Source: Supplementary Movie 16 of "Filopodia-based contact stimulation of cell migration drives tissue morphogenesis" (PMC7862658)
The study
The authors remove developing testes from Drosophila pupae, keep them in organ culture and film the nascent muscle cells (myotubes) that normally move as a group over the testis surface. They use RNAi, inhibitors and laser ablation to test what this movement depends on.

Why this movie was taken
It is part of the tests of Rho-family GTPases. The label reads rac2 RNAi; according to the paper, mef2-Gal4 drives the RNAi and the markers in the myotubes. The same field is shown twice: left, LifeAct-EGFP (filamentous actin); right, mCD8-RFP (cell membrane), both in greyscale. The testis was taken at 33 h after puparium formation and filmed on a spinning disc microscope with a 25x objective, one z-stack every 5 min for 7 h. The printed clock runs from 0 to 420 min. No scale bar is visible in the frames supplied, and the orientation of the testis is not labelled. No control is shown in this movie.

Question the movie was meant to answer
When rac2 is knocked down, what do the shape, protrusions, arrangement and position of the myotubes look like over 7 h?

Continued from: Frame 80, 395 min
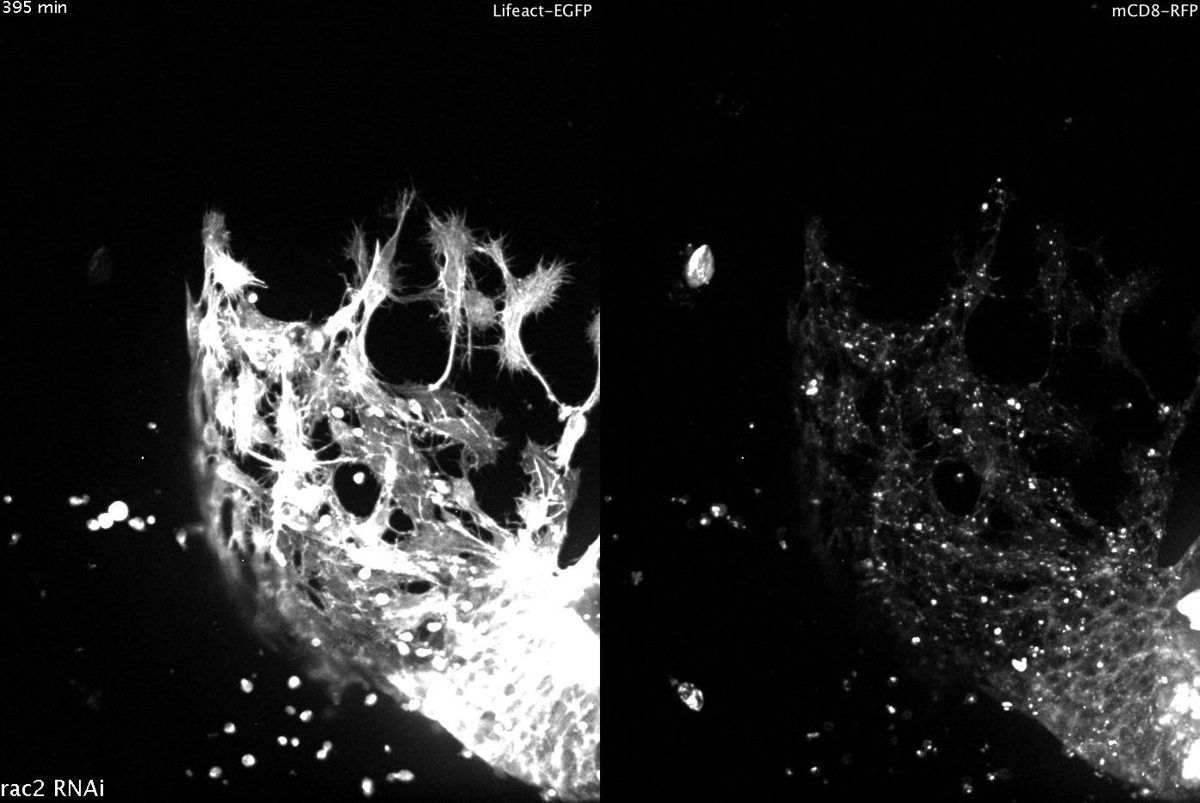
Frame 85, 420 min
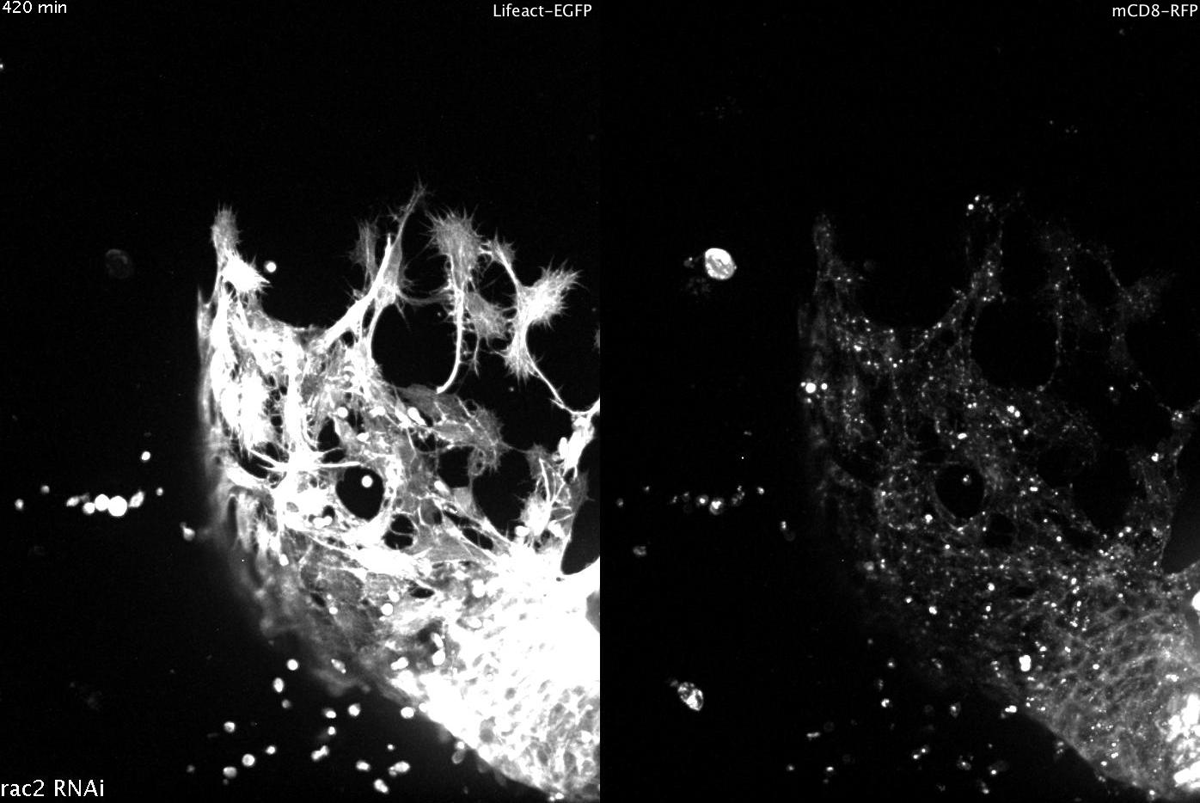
The myotubes end the movie still protrusive and joined, but without gaining clear ground at the front. The central leader's process mostly moves with the drifting tissue, and its tip frays into fine filopodia. The bright mCD8 puncta do not travel with it and are left to one side of its tip, so they are probably outside the process rather than carried in it. The inner paired cell keeps its taut tail and the outer keeps its flank tether. The leader nearer the basal margin draws in its pointed side protrusion; a rounded body touches its edge for about 10 min and then drifts off, so it is probably only loosely attached.

The round gap persists. The opening beside the large forward gap becomes clearer and rounder, consistent with tension, though thin processes still edge it.

Over 7 h, this knockdown therefore permits filopodia, local gap closure and cohesion. Leading tips gain only about a tenth of the visible width of the organ, and the sheet edge between them ends farther back than it began. Without a control or a measure of knockdown, the gaps, stretched cells and poor advance cannot be assigned to Rac2 loss.

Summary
Testis myotubes crawl as a connected group: filopodia explore free surface, contacts hold neighbours together, and tension probably stretches cells where coverage is sparse. At 0 min, spiky front cells lead a perforated sheet. By 110 min they have rearranged into a network around large, smooth-edged gaps, a flank cell has advanced along a strand, and one slender bridging cell has collapsed within about 5 min (80–85 min) and rounded up. From about 160 to 270 min, front cells gain modest ground at both sides, and filopodia-bearing cells fill much of one central gap while its neighbour becomes round and actin-rimmed. Around 270 min the central leader extends a long, thin process, which withdraws, briefly touches a neighbour (295–300 min), re-forms as a single process by 355 min and later fills with membrane, but its body follows only modestly. Another leader compacts into a star by 315 min and re-expands by 395 min. At 420 min the front is a few separated, tethered leaders with little net advance. From about 270 min the margin beside the basal region moves inward by roughly a fifth of the visible organ width while the middle of the sheet hardly moves. That fits narrowing or bending of the testis better than rotation; the muscle sheath is known to shape the testis tubule (PMC5769643).

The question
The movie answers partly. It describes the rac2-knockdown myotubes well: they keep abundant filopodia throughout (0, 110, 270, 355 and 420 min), and most stay connected, although individual contacts break and reform. Shapes shift from a broad, spiky front at 0 min to narrow, stretched leaders at 270–420 min. Arrangement is uneven: gaps close in some places (270 min), while the round gap and the large forward gap persist to 420 min. Position changes little: leading tips gain about a tenth of the visible organ width, and the sheet edge between them falls back. In an unperturbed LifeAct movie from the same study (Supplementary Movie 1, htl-Gal4), the front advances roughly 100 µm in 7 h as broad, spiky groups, although that testis also keeps some smooth-edged gaps. Poor advance and the indented front are therefore the better candidates for a Rac2 effect; gaps alone are not. Driver and possibly stage differ, this is one testis each, and knockdown was not measured, so cause remains open.

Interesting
First, mCD8 puncta without clear LifeAct partners lie ahead of the front from 0 min, and the central leader's process grows out to meet such a cluster (270–355 min), then drifts away from it (420 min). They were there before the process, so it did not shed most of them. They could be debris on the surface or material left by other cells. Confidence is moderate that they are extracellular, low for their source. Mosaic membrane labelling with faster imaging would reveal it.

Second, the central gap rounds and gains an actin-rich rim (215–270 min) that persists to 420 min, while a neighbouring gap largely fills. Rim tension may balance spreading. Confidence is moderate for tension, low for its source. Myosin imaging and recoil after laser cutting of the rim would test this.

Third, rounded, LifeAct-positive bodies accumulate outside the testis, from about two at 160 min to about twenty from 300 min. Such bodies also appear in the unperturbed testis, so they may come from culture or normal development. LifeAct meanwhile roughly doubles across the tissue, saturating the base, without an mCD8 rise; unperturbed testes in Movie 1 brighten much less (about 20% at most). Actin assembly, reporter accumulation, tissue thickening or display differences could explain this. Confidence in any cause is low. Death markers, cell tracking and phalloidin staining against stage-matched controls would separate these.

